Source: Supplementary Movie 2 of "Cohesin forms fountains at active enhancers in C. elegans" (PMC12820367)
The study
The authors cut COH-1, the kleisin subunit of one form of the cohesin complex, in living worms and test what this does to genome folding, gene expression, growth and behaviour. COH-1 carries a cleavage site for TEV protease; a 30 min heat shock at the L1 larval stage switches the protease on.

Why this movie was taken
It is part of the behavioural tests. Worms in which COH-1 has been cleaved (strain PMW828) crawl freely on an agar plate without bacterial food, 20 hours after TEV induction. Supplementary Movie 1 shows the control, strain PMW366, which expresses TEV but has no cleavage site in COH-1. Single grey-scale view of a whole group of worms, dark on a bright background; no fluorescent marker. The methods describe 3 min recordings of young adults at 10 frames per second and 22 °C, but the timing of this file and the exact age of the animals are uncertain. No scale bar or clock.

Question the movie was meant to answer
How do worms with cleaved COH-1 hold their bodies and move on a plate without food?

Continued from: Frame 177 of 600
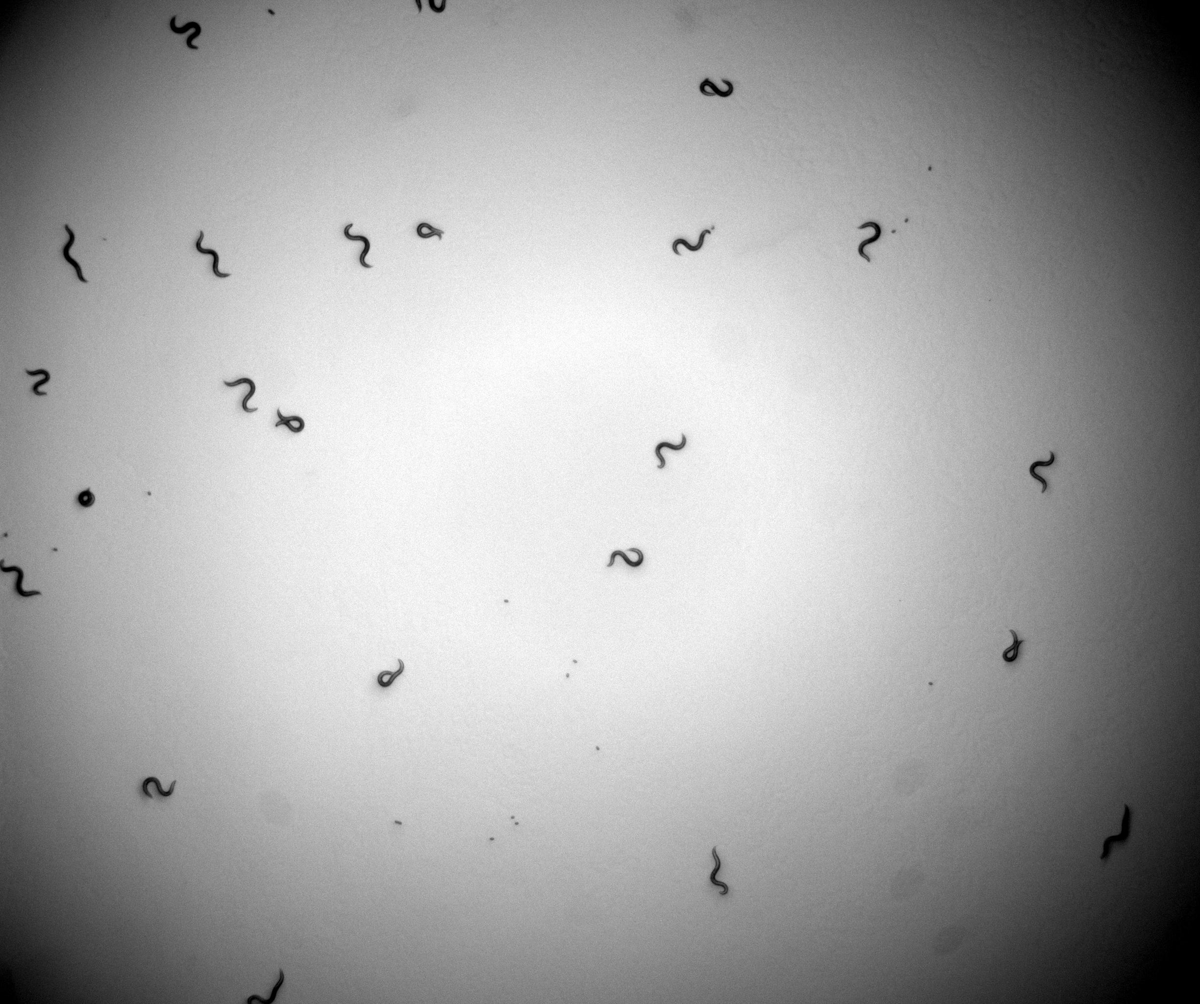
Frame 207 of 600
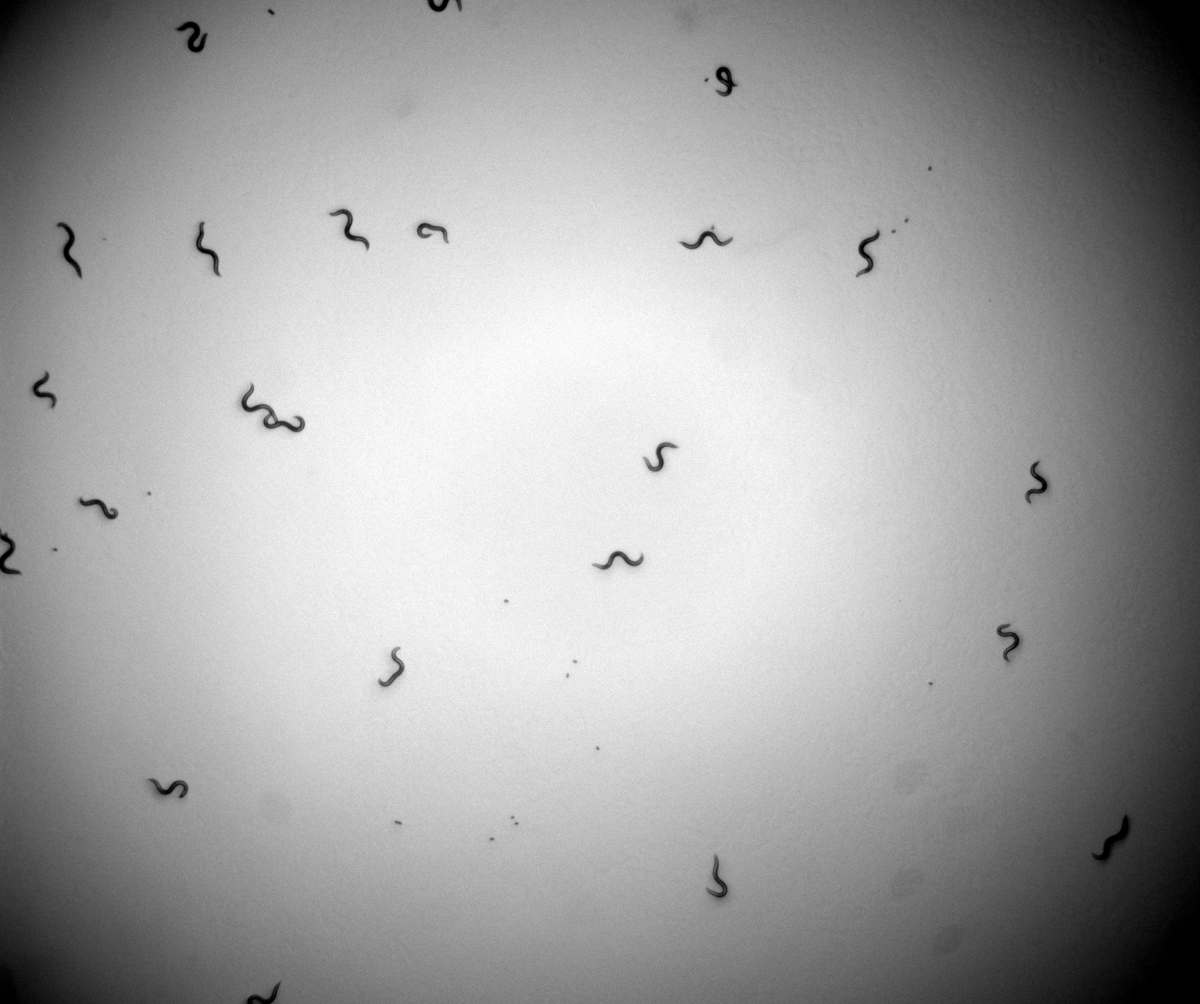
The motor circuits of these worms release nearly all the held bends in this interval, so the coils are mostly prolonged, reversible states rather than fixed contractures. The ringed worm pushes one end out, its loop shrinks and opens behind that end, and the emerging end then hooks. The repeatedly looping worm, the longest-lasting coil, opens more slowly into a hook, so its muscle can relax too. The right-edge worm and the lowest left-hand looper unfold into S shapes.

Release does not restore a limit on bend depth. The worm near the top opens into an S, then quickly closes one end again. In a touching left-hand pair, one worm opens its old loop while its other end curls tightly against its neighbour; contact could contribute there. Overshoot followed by delayed release fits altered stretch feedback better than a general loss of GABA, since GABA-deficient worms make shallow body bends (PMC3614513), although inhibition could still fail locally.

Another left-hand worm advances about half its end-to-end length, while the shallow upper-left animal again barely moves.

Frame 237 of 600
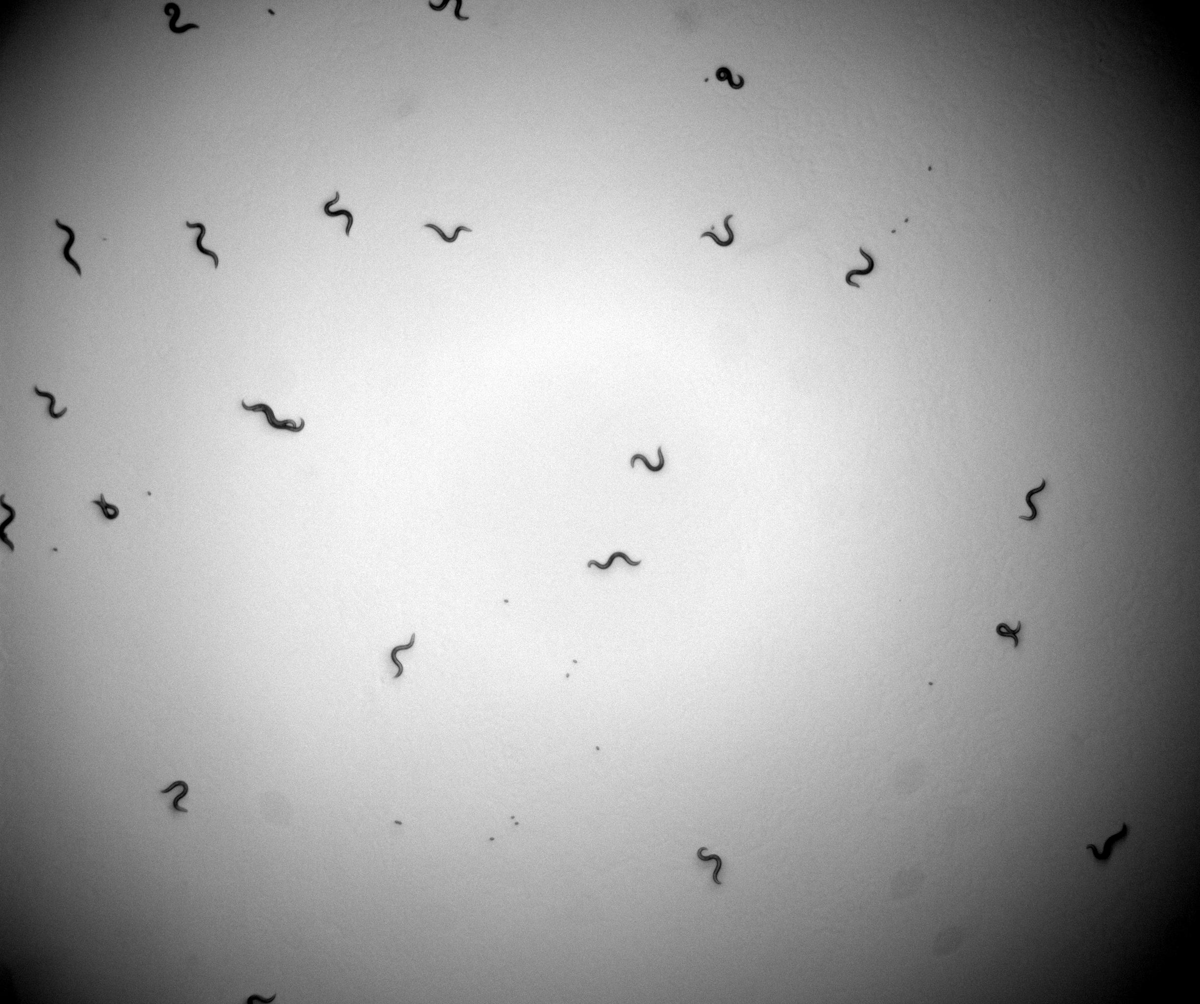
The worms' motor circuits turn hooks into loops again, and two animals show how: an oversized bend begins at one end and appears to move inward without flattening. In a lower left-hand worm the hook first closes against the body, then the tip emerges past the crossing until both ends project from a mid-body loop. The right-edge worm, open at the start, repeats the same sequence, making an isolated omega turn less likely. Propagation therefore probably survives, while local curvature is poorly limited.

The worm near the top keeps its loop and again curls its other end the opposite way, so muscles on both sides still contract strongly. In contrast, an upper left-hand worm flattens its hook into a shallow wave as it advances, and the left-edge worm also travels without closing a loop.

The touching pair settles side by side. Contact or the plate's water film could constrain their bends, so their posture is weak evidence about COH-1.

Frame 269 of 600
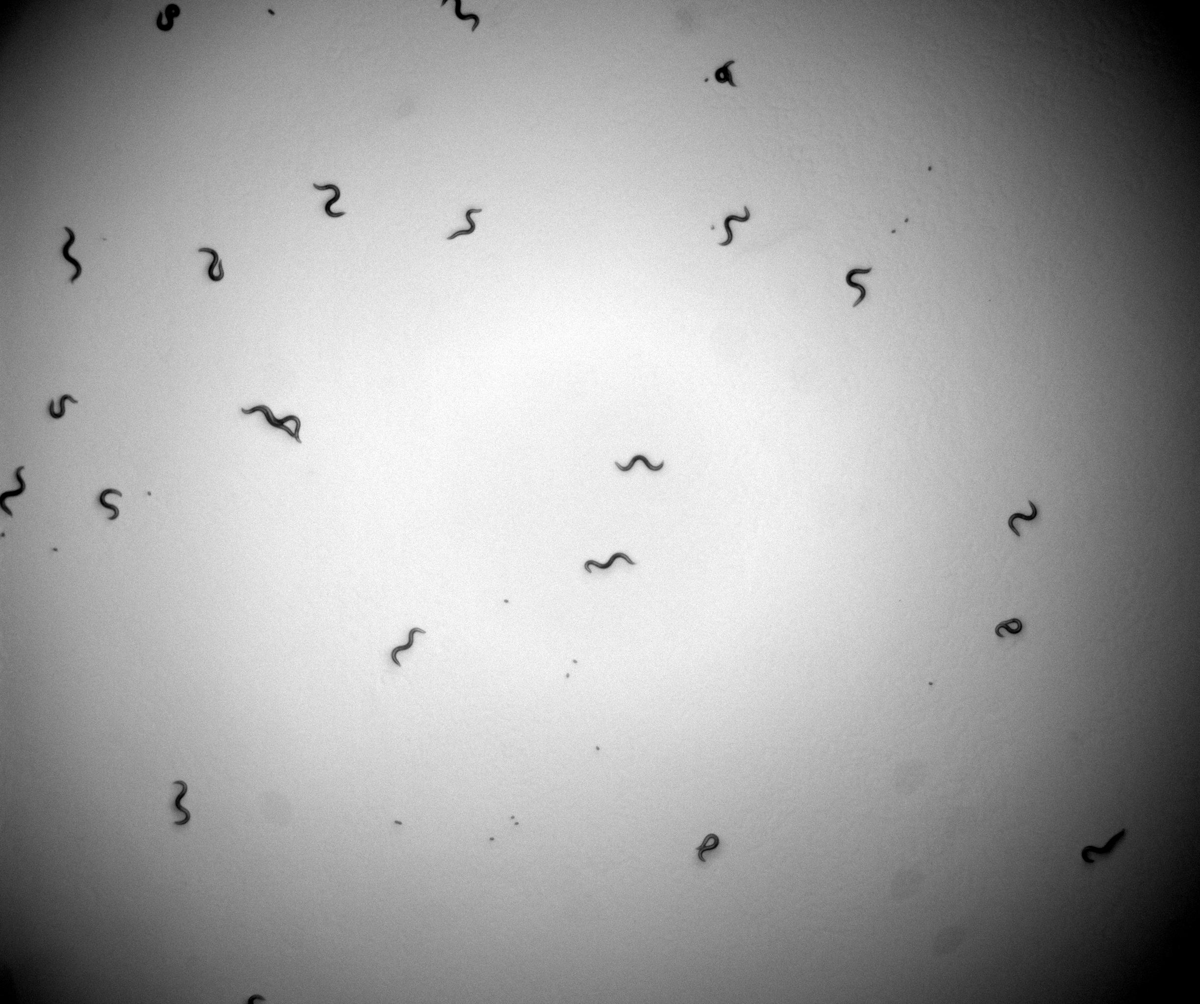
The worms' motor circuits now carry one oversized bend through what looks like its full course. The lower left-hand looper starts with both ends projecting from a mid-body loop; one end then draws in, leaving a 6-shaped coil that opens into an S. After its earlier hook-to-loop sequence, this fits a bend that travels along the body and is released at the far end, so propagation probably survives in this animal.

Other animals begin new overbends. An upper left-hand worm reverses its direction of travel at the start, covers over a third of a body length with a moderate wave, then its new leading end curls back until it meets the body. Crawling waves start at the leading end, so their depth may already be set too high at initiation. An omega turn, which begins with a deep head bend after a reversal (PMC3614513), would look the same if its earlier slow travel was backward; the ends cannot be told apart. A worm near the bottom also closes a loop, and the one at the top-left corner tightens opposed curls. The right-edge worm and the worm near the top stay looped, so release timing still varies.

The touching pair bow apart at one end without separating; contact still limits inference. The left-edge worm keeps travelling without looping.

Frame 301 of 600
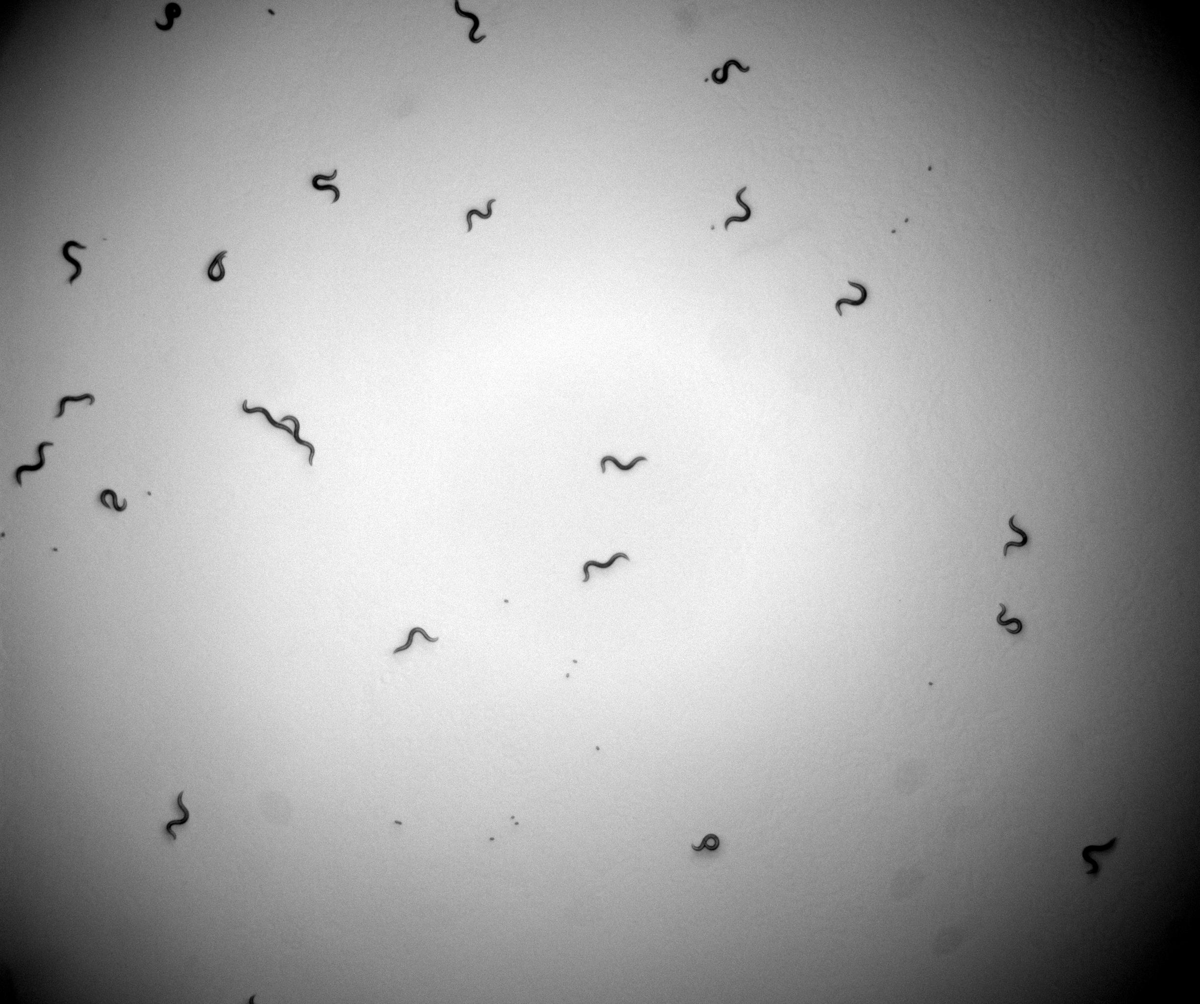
The worms' motor circuits keep combining active propagation with slow release of deep bends. The upper left-hand worm that had just curled onto itself quickly crosses its own body, then holds a ring with one end projecting for the rest of the interval. These worms take about 60 frames over a whole wave, so a bend should normally leave any one place in about 30; the ring has reached that limit without moving on, though a slow omega turn is not excluded. The lower left-hand looper overbends again, closing a ring and only starting to open at the end, so its earlier release did not reset bend depth.

The right-edge worm unfolds late into a tight S. The worm near the top extends its free end into a wave while keeping its loop, so release fails locally while muscle elsewhere still works, perhaps from altered stretch feedback or a local lack of inhibition.

The touching pair slide lengthwise past each other, so contact has not pinned them. The left-edge worm advances over half its end-to-end length without looping, and a neighbour flattens its S, so the defect remains uneven between animals.

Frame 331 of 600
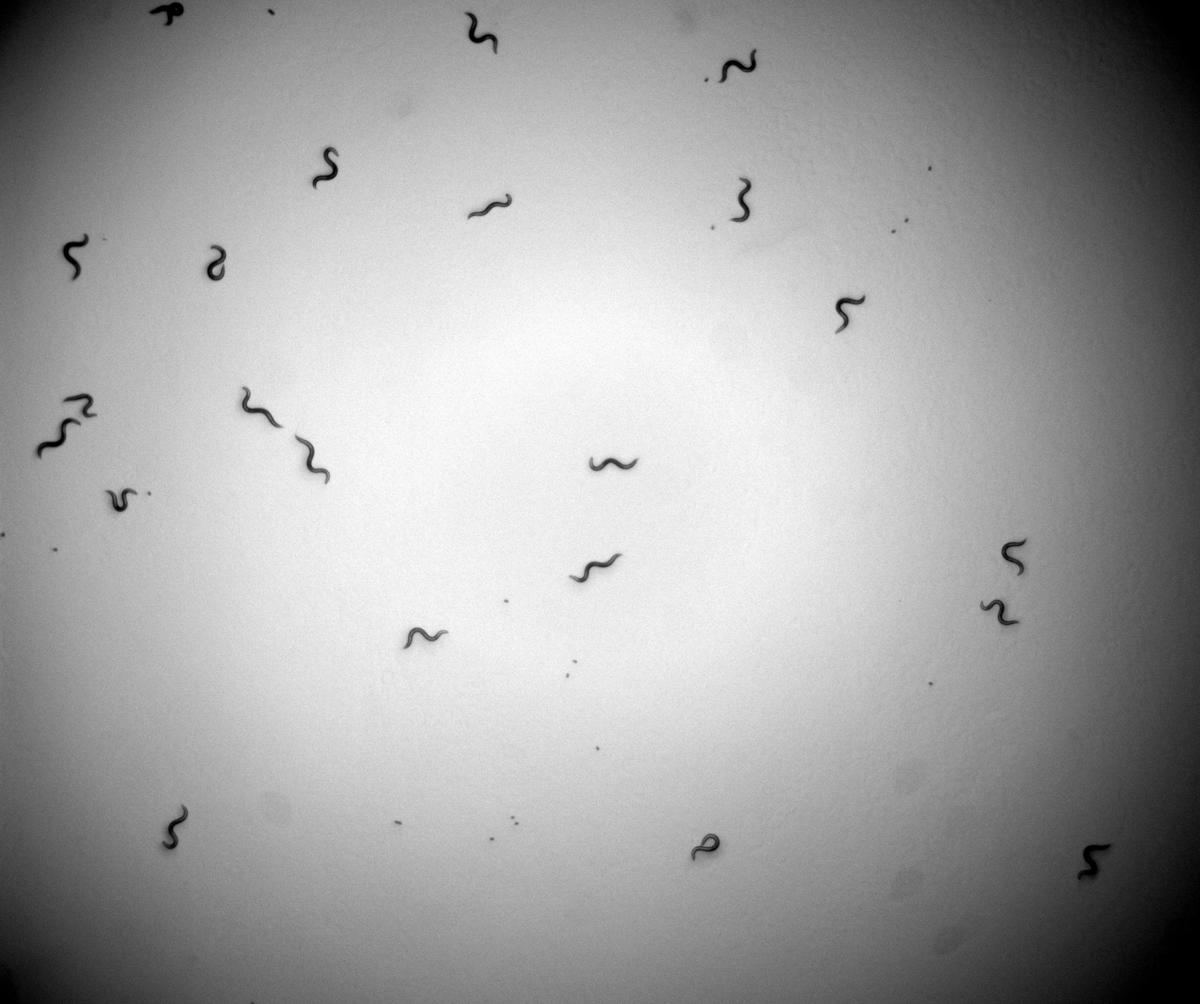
The worms' motor circuits mostly release bends in this interval, often as a bend of opposite sign forms next to the loop. The upper left-hand ring extends its projecting end, curves it the other way and slowly opens into an S with a nearly closed hook below. If that end is the head, this is the alternation expected when a new bend follows an old one toward the tail, so the ring was probably a late-released wave. The worm near the top opens early into an S, and the lower left-hand looper unfolds steadily into a W.

The worm near the bottom lengthens its free end but keeps its loop, so release timing still varies.

The touching pair slide apart and separate, which rules out lasting entanglement. Both hold open waves afterwards, so losing contact does not trigger coiling at once. The left-edge worm again advances over half its end-to-end length, and the neighbour it approaches deepens a hook, starting before any clear contact.

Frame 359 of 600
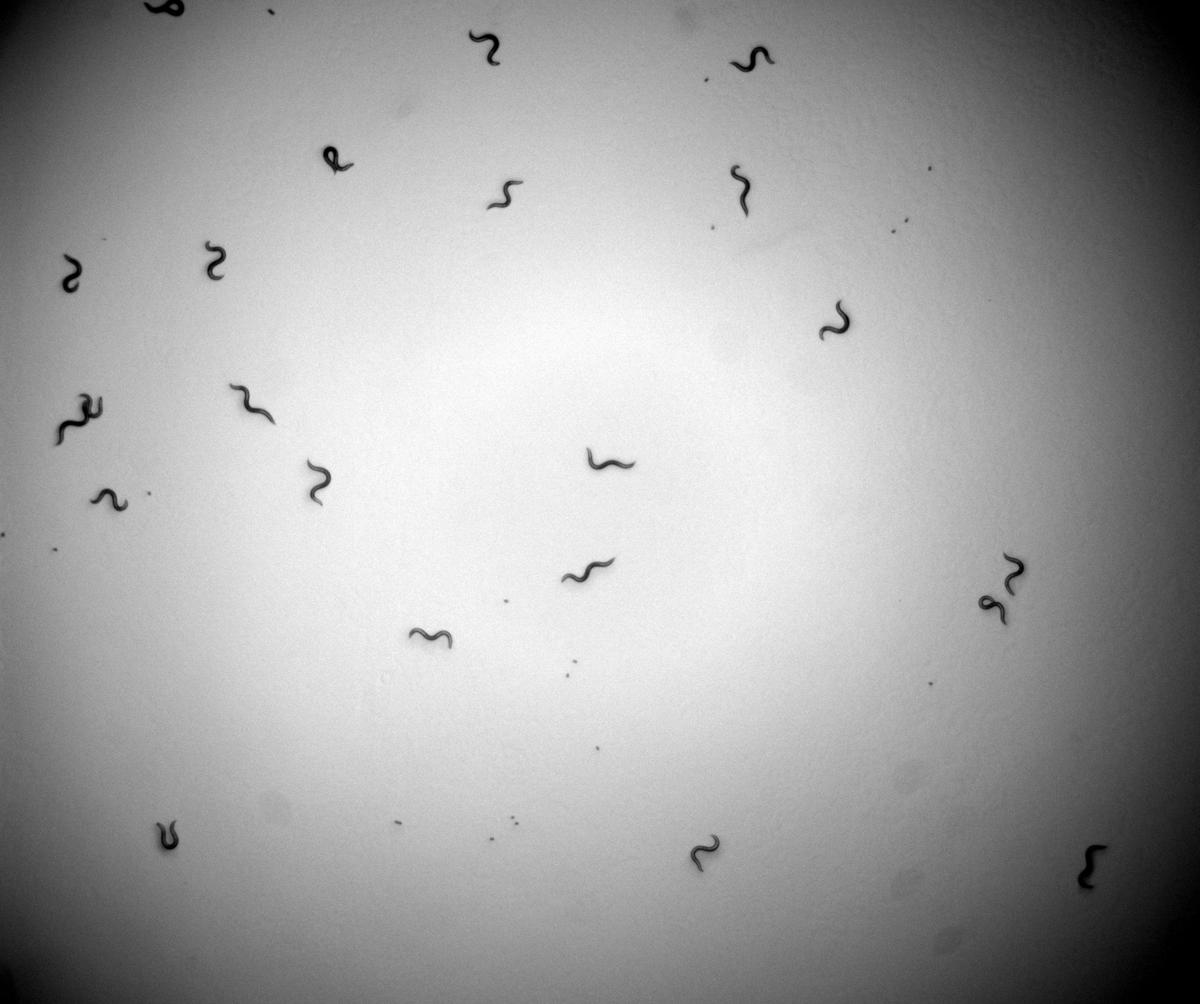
The worms' motor circuits re-form loops in some animals while clearing them in others, so deep bending recurs as a cycle rather than ending with a single release. A worm at upper left, which had just opened a deep hook into an S, tightens its upper, leading hook until the body crosses itself and both ends project, and is still looped near the end. The lower right-edge worm curls one end shut by mid-interval and keeps it closed. Both had looped before, which makes an isolated omega turn less likely and probably reflects bend depth that is poorly limited each time a wave forms.

Release continues elsewhere: the worm near the top, which had just opened, keeps an open wave, the bottom worm's persistent loop finally opens into a hooked S, the ringed upper left-hand worm loosens further, and the lower left-hand looper flattens its W into an open wave. The shallow upper-left worm, nearly stationary until now, shifts and deepens its lower hook.

The lower worm of the separated pair moves away and deepens its bends without touching anything, so contact is not required for deep bending. The left-edge worm now meets its neighbour, which folds more tightly; there, contact could contribute.

